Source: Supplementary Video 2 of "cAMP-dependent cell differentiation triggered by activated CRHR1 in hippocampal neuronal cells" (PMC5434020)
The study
The authors use HT22 cells, a mouse hippocampal neuronal line, stably expressing the G protein-coupled receptor CRHR1 (HT22-CRHR1, cMyc-tagged receptor). They add its peptide ligands, corticotropin-releasing hormone (CRH) or urocortin 1 (UCN1), and study the cells' responses and the signalling pathways behind them.

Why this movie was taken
It follows live HT22-CRHR1 cells given 100 nM CRH at time 0. Companion movies show the same cells under basal conditions (Video 1) and with 100 nM UCN1 (Video 3). It is a single-panel, greyscale transmitted-light view with a relief-like look; no fluorescent marker is described or visible. The file has 61 frames of 1024 x 1024 pixels. No clock or scale bar is seen in the first and last frames, and the frame interval, total duration, magnification and medium for this movie are not stated in the text available. Whether the first frame is exactly time 0 is also not stated.

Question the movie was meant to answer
What, if anything, happens to the shape and behaviour of the cells over time after CRH is added?

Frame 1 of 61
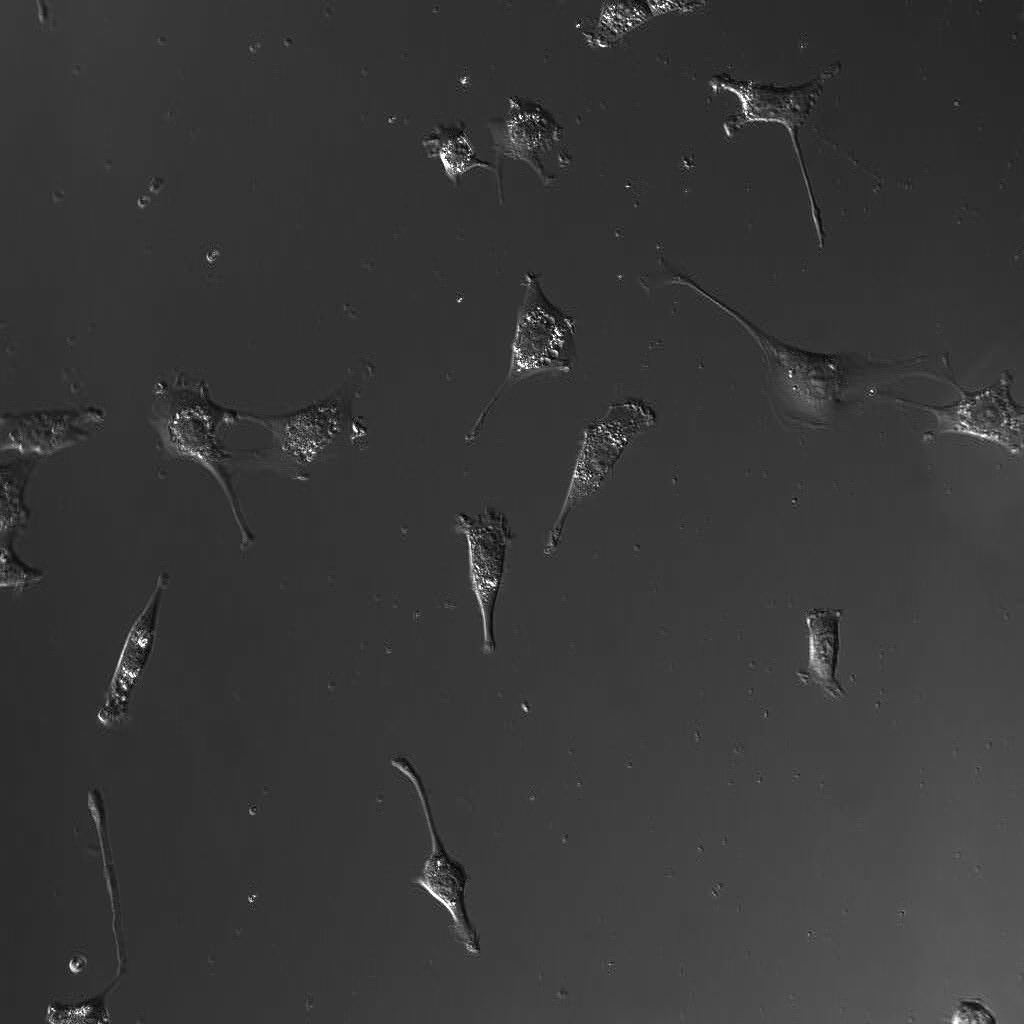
These HT22 cells are proliferating, hippocampus-derived neuronal cells whose shape reflects a balance between actin-driven protrusion, actomyosin contraction, adhesion to the substrate and microtubule support of long processes. They carry added CRHR1, a receptor that typically couples to Gs. CRH binding should activate adenylyl cyclase and raise cAMP, which acts through PKA and Epac. In other neuronal lines, cAMP often lowers RhoA-driven contractility and favours process extension, so the experiment asks whether CRH reshapes these cells.

At or near CRH addition, the population is sparse, mostly attached and already varied in shape. Several cells are wedge-like, with a broad, ruffled end and a tapering tail, the polarity expected of a crawling cell, although one frame cannot show movement. Others are spindle-shaped or compact. A few already have thin processes longer than their cell bodies, some with swollen tips. In the close-up, one flattened cell has a long process ending in a small splayed tip, perhaps growth-cone-like, and reaches thin lamellae and strands toward its neighbour.

Existing processes are therefore not evidence of a CRH response. Some may be trailing tails rather than neurites, so what matters is whether they lengthen, branch or persist while cell bodies change.

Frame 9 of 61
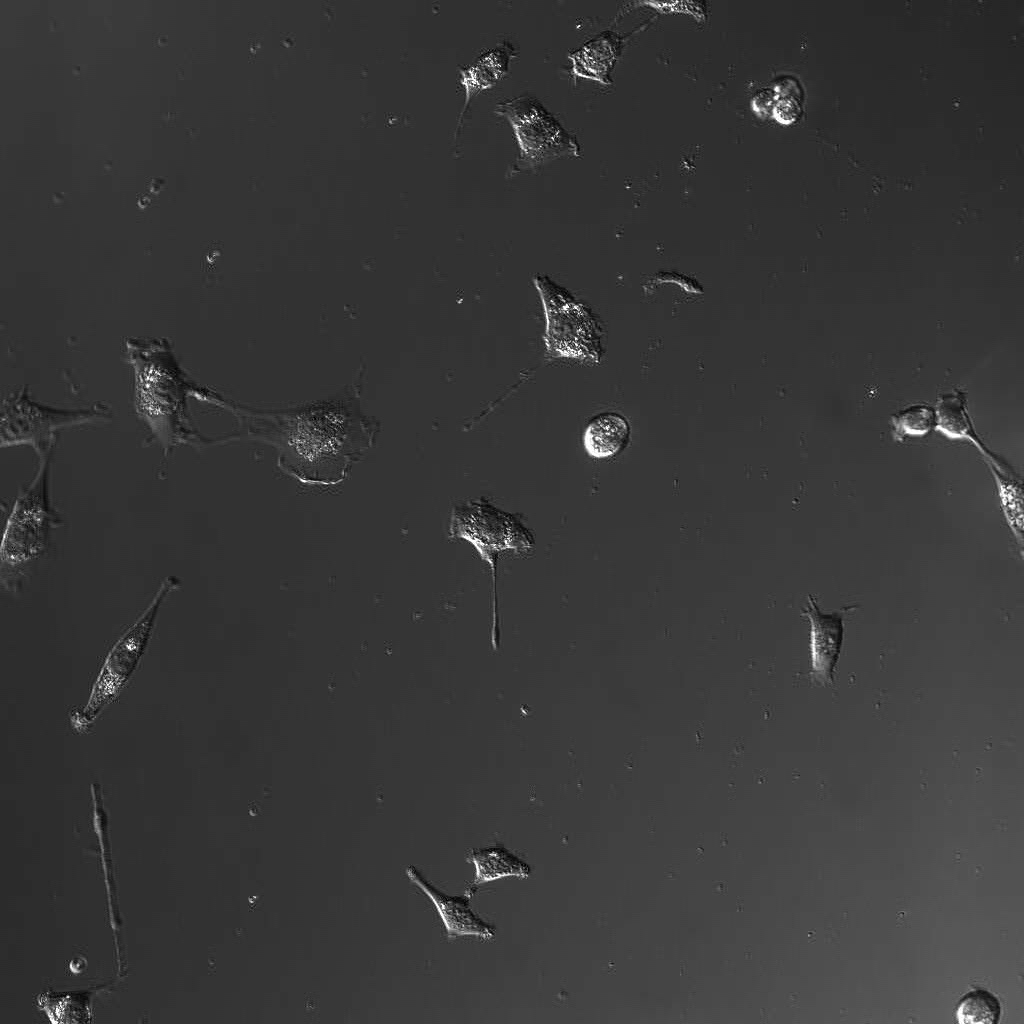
The cells are still cycling, and mitosis is the most abrupt reshaping here. An attached cell enters division by dismantling adhesions and stiffening its actin cortex, so its processes collapse. The lower spindle-shaped cell rounds up, cleaves, and its daughters respread while still joined by a narrow bridge, probably the midbody. The flat cell with the long process also rounds and appears to split in two, leaving a fragment of that process stranded where its tip was anchored. A third cell has rounded into a three-lobed cluster (a multipolar division or blebbing are both possible), and a central wedge cell has just become a smooth sphere.

Among cells that stay spread, one wedge cell gathers its body into a broad, ruffled fan, while its tail thins with its tip fixed in place. This makes a neurite-like process without tip growth, probably by cytoplasm being drawn forward. Another cell's tail dwindles to a faint strand.

Division is expected in this line, so none of this can yet be attributed to CRH.

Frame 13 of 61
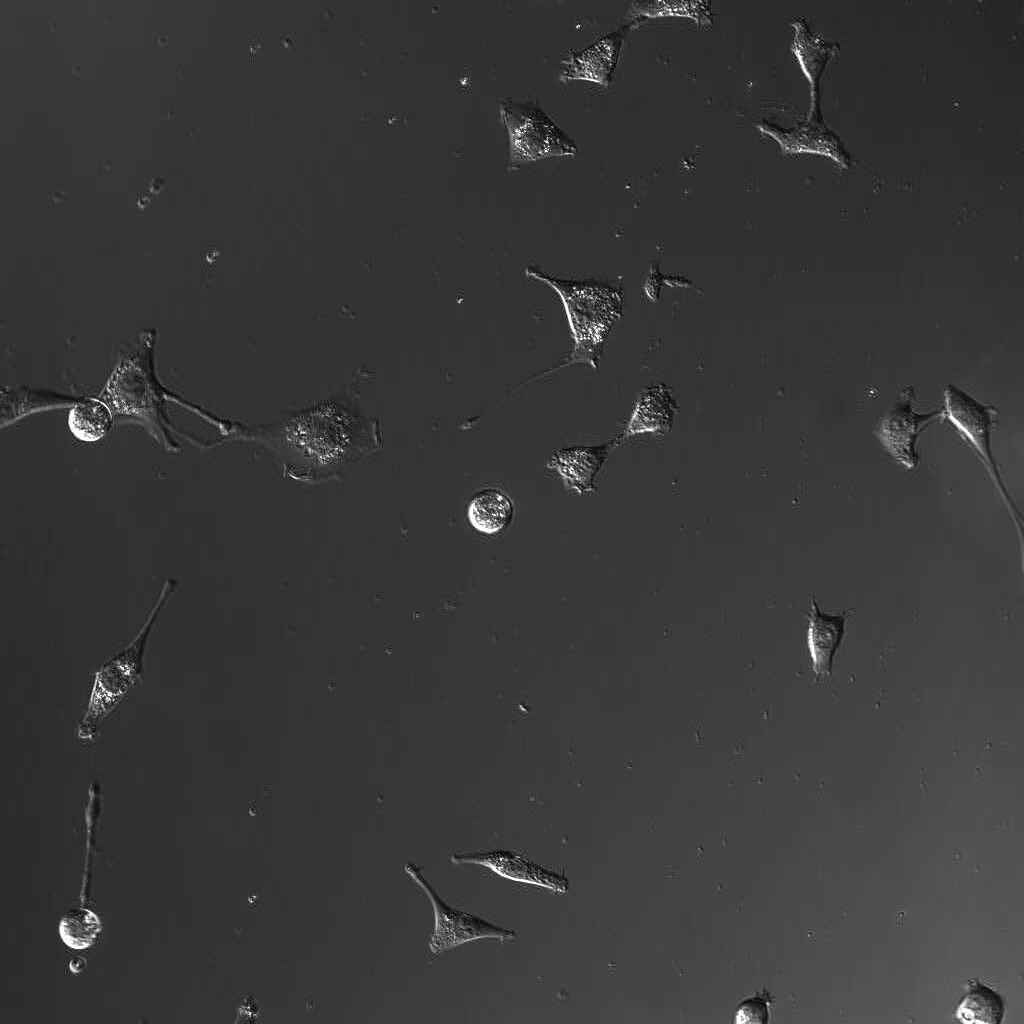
Mitosis is still the main force reshaping these cells. The central sphere cleaves into two daughters that respread with ruffled outer ends and crawl apart, stretching a thin bridge between them. The three-lobed cluster resolves into two bridged daughters, so the third lobe was probably a bleb and not a sign of multipolar division. The older lower daughters have lost their bridge, consistent with abscission.

The fan-shaped cell held its tail, then withdrew it abruptly and became a smooth sphere, probably entering mitosis, so that process was no stable neurite. At the lower left, another cell rounds and is drawn toward its process's anchored tip, as if the process were under tension. A third sphere beside the left-hand cells was probably pulled along its process in the same way.

The upper wedge cell ruffles on one side and moves away from its adhesions. One corner stretches into an arm while its old tail is drawn out to a faint strand, still running to its anchored tip. Processes still form by body movement and vanish by retraction, with no clear CRH-driven outgrowth.

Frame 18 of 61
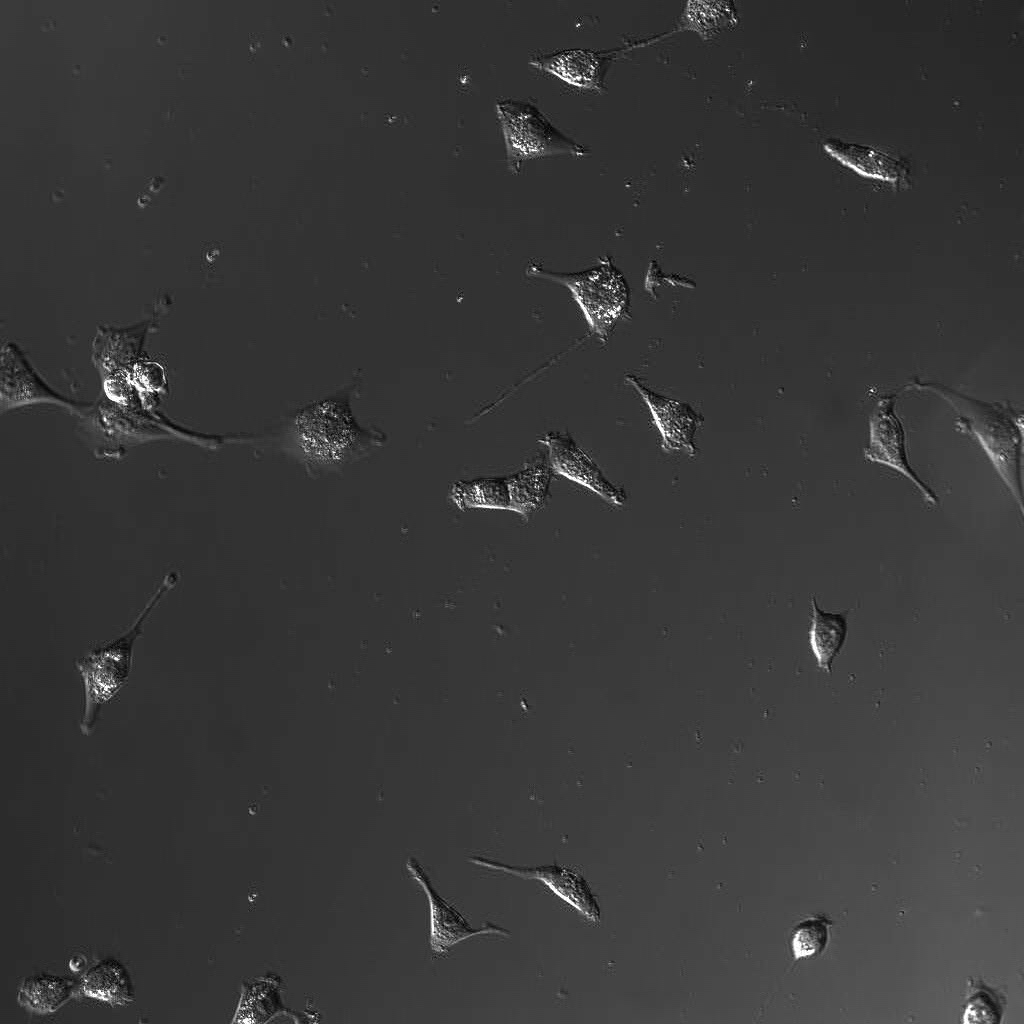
Several more rounded cells prove mitotic, so division and crawling still explain most of the reshaping. The central sphere cleaves within one frame and its daughters flatten side by side over the next few. The lower-left cell loses its process as it rounds and splits. Among the left-hand cells, the sphere that had been pulled along its process divides and respreads, then a neighbouring sphere forms and cleaves. Mitotic rounding and tension along an anchored process therefore probably acted together in that first cell: as adhesions were released, the taut process drew the body in before it divided.

Older daughters are repolarising: the central pair loses its bridge and both cells taper. At the upper right, a crawling cell stretches into a spindle, then shortens forward in one frame, probably as rear adhesions give way to actomyosin pull.

The upper wedge cell's thin strand still holds. Like the lower spindle's lengthening tail, it may become a lasting process, but such changes remain cell-by-cell, with no synchronous response to CRH visible.

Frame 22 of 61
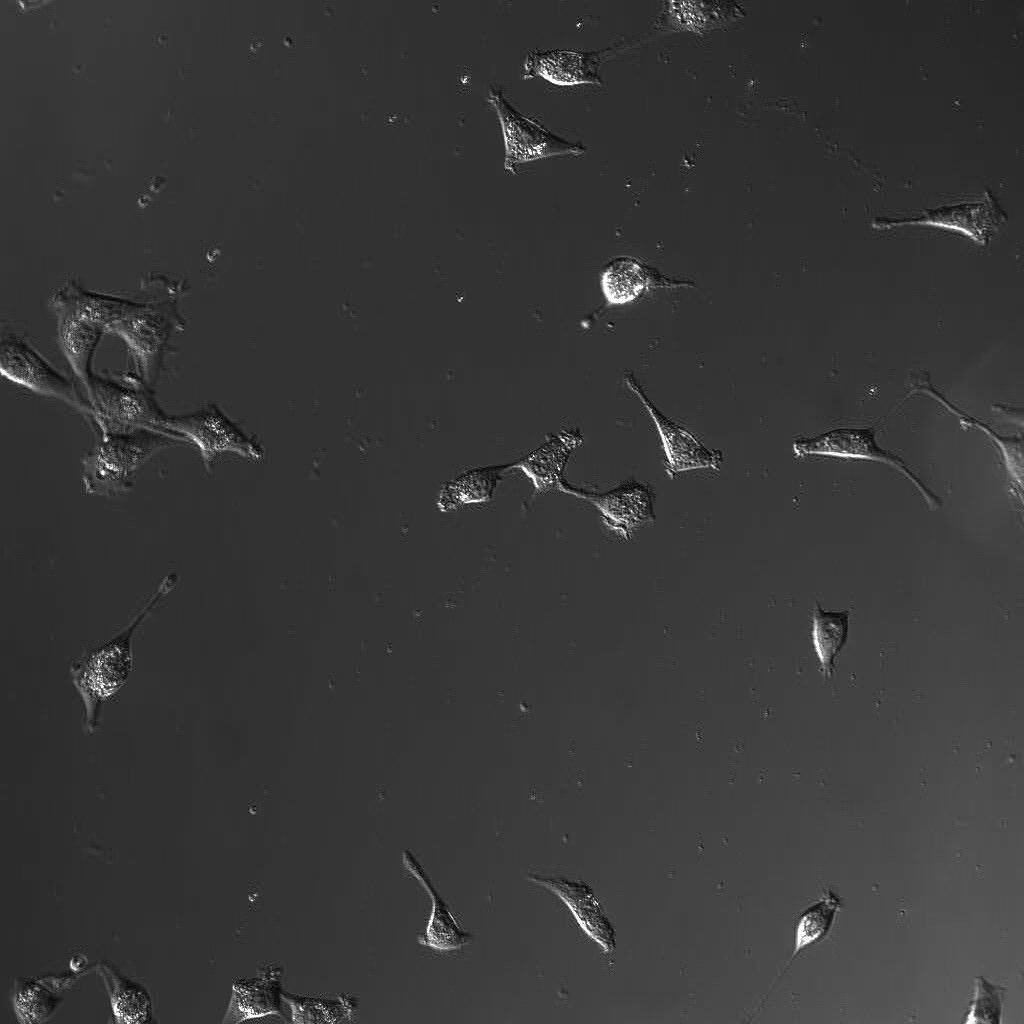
The two tails I flagged as possible lasting processes both fail, so neither was a stable neurite. The lower spindle holds its tail for one frame, then retracts most of it within the next as the body advances. The upper wedge cell spreads onto the neighbouring fragment, then loses its upper arm and long strand in one frame as it becomes a sphere, probably entering mitosis, though it has not cleaved.

Beside the left-hand cluster, the spread cell linked to it by a thin process rounds, shifts toward the cluster, cleaves and respreads against it. This is a second case there of mitotic rounding combined with tension along an anchored link.

Elsewhere crawling still makes processes. At the upper right, a cell advances, compacts and re-forms a fan and tail, leaving a beaded track of probable membrane remnants. The right-hand cell's body swings away from its fixed tail tip and stretches a thread toward its neighbour. No shared, CRH-timed outgrowth is evident.

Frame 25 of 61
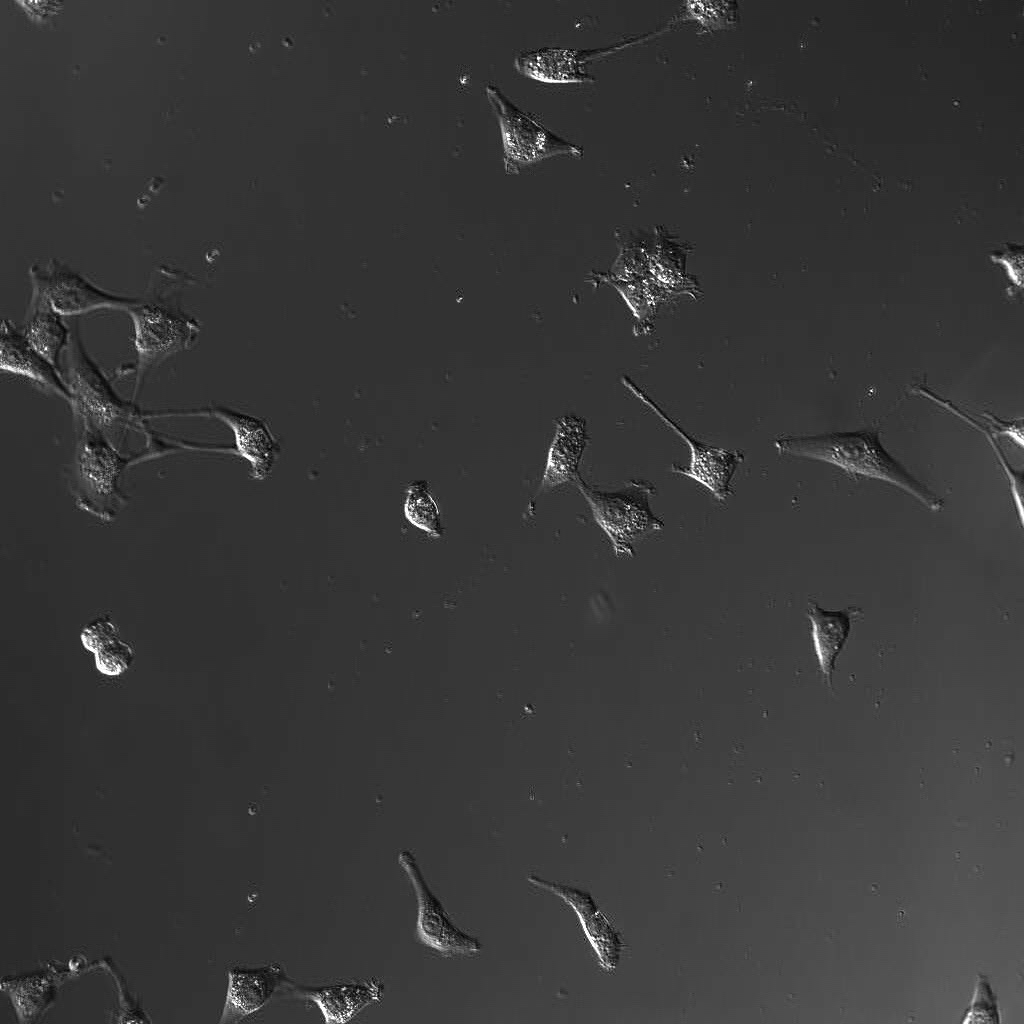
Two more divisions, together with cells pulling apart, explain most of this interval. The upper wedge cell's sphere becomes a cluster of three lobes within one frame, confirming the suspected mitosis, and flattens into a single ruffled sheet. The third lobe may be a bleb, as in the earlier three-lobed cluster, or this may be a multipolar division. At the left, a cell with a long, knob-tipped process absorbs both processes into a sphere within one frame, then furrows in the next, so even long processes need not outlast mitotic rounding.

Rounding is not always division. The left cell of the central chain breaks its link, recoils into a compact ball and elongates again without cleaving, probably because released tension outpaced its adhesions.

Contacts and fixed tips are still drawn out into neurite-like threads. One cell crawls away from the left-hand cluster on two lengthening tethers, and the wedge cell right of centre thins its tail as its body advances from the anchored tip. The lower-right spindle vanishes in one frame; detachment or recoil along its tail are both possible. No coordinated, CRH-linked outgrowth is evident.

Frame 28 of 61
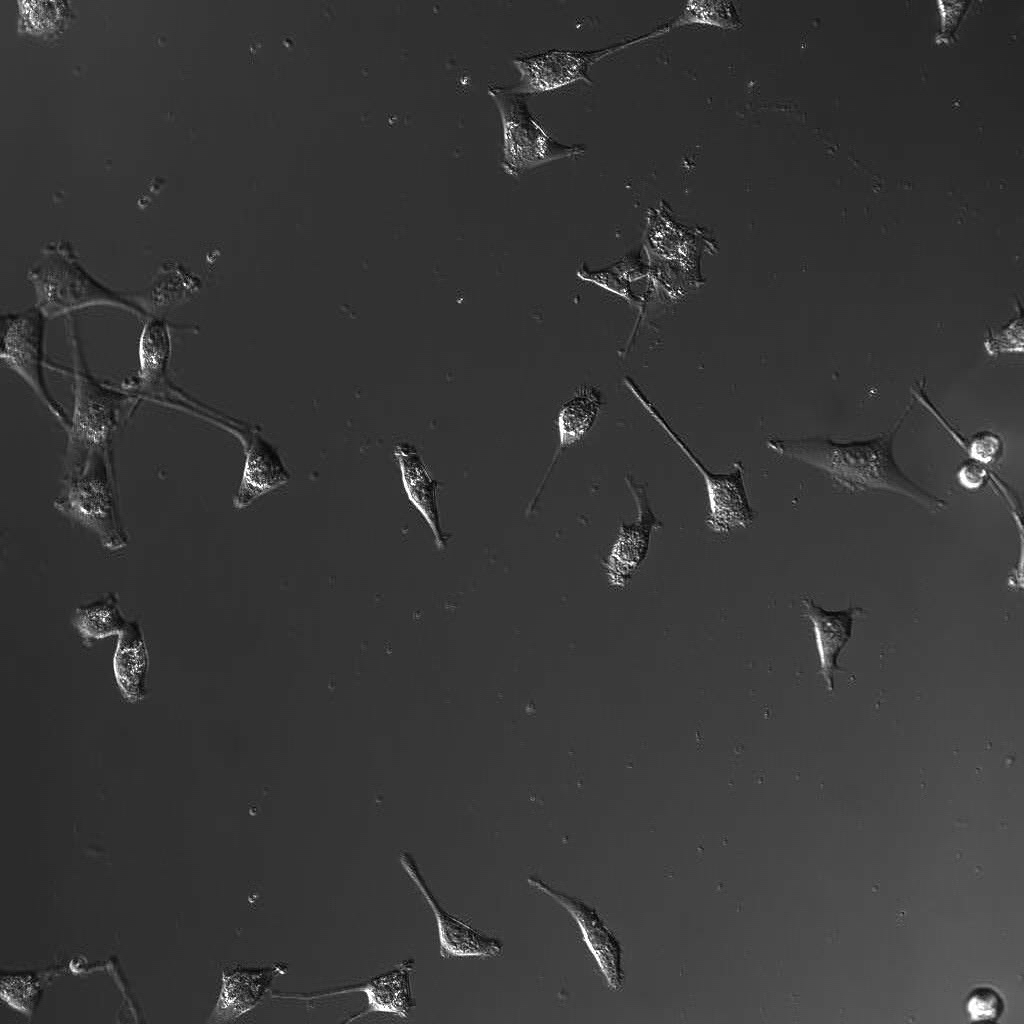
Crawling away from fixed adhesions still makes most of the processes, while division continues alongside it. The central pair breaks its bridge: the upper cell moves off and draws a thin thread from its anchored tail tip, while the lower cell keeps only a short, retracting arm. Right of centre, the wedge cell's tail lengthens with its tip still fixed, so the growth again comes from body advance; this tail is now among the longer-lived ones.

At the right edge, a cell becomes a sphere and then cleaves, yet thin processes still run away on both sides. Either this cell keeps its processes through mitosis, or the strands belong to an underlying neighbour.

The flat cell beside it stretches a tapering link toward that process's tip, perhaps through adhesion. In the ruffled sheet left by the three-lobed division, clefts open and one tapered cell begins to pull out of the larger mass. Other daughters respread and pull apart, and the compact cell left of centre elongates into a spindle. A lower-right cell rounds, probably for mitosis. No shared CRH-timed shift appears.

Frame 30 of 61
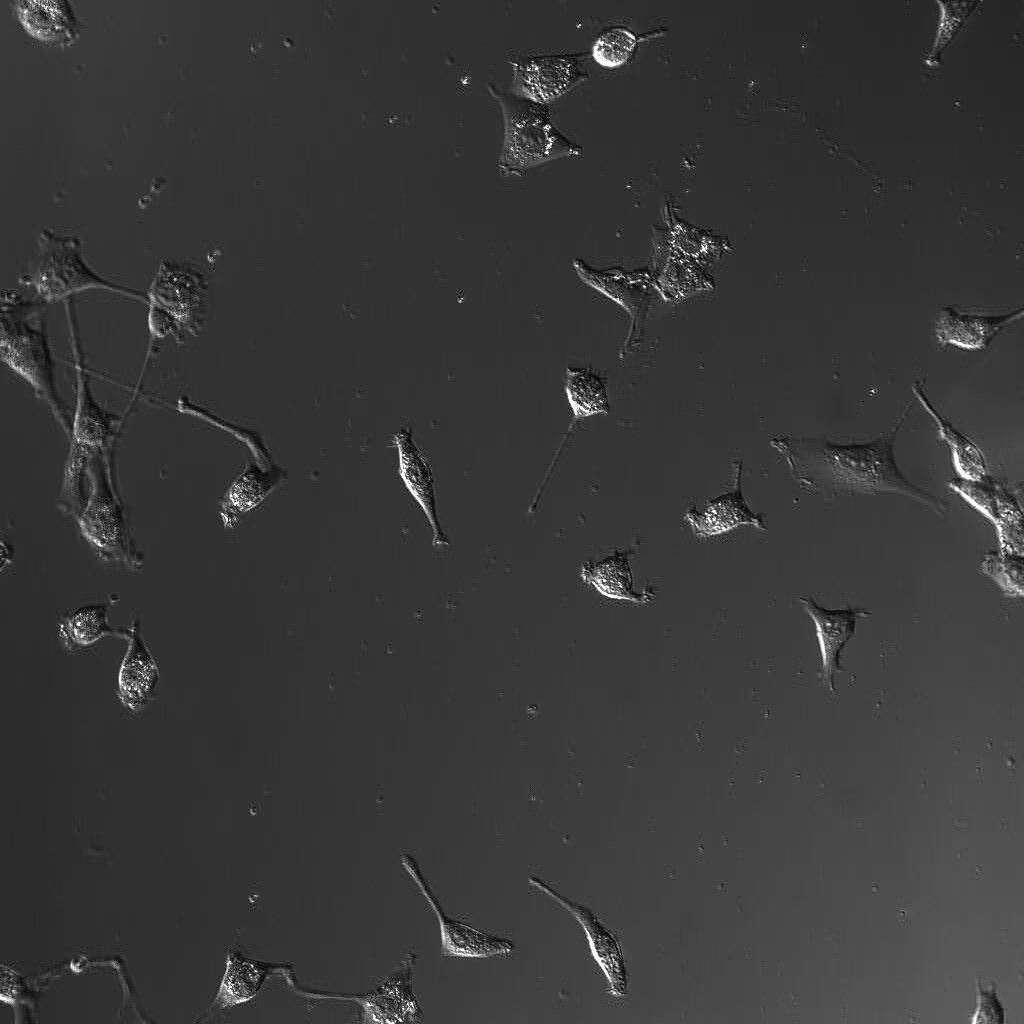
Rear release now removes the longest crawling tail. The wedge cell right of centre kept its tail anchored, then lost nearly all of it within one frame as the body compacted and turned sideways, probably because contractile tension overcame adhesion at the tip. I had called that tail longer-lived, but it was no stable neurite. The lower cell of the former central pair also withdraws its arm, while its partner's thin thread persists.

At the right edge, the daughters respread, and the upper one elongates directly into the old process. This favours a process that survived mitosis and was inherited, rather than an underlying neighbour's.

At the top, a linked cell rounds and is drawn along its link to its neighbour, probably entering mitosis, though it has not cleaved. In the left-hand cluster, a spindle cell moves up against the ruffled cell and the thick connection to the lower cell parts, leaving a knob-tipped process. The flat cell, meanwhile, broadens a lamella. These opposing changes still show no shared, CRH-timed response.

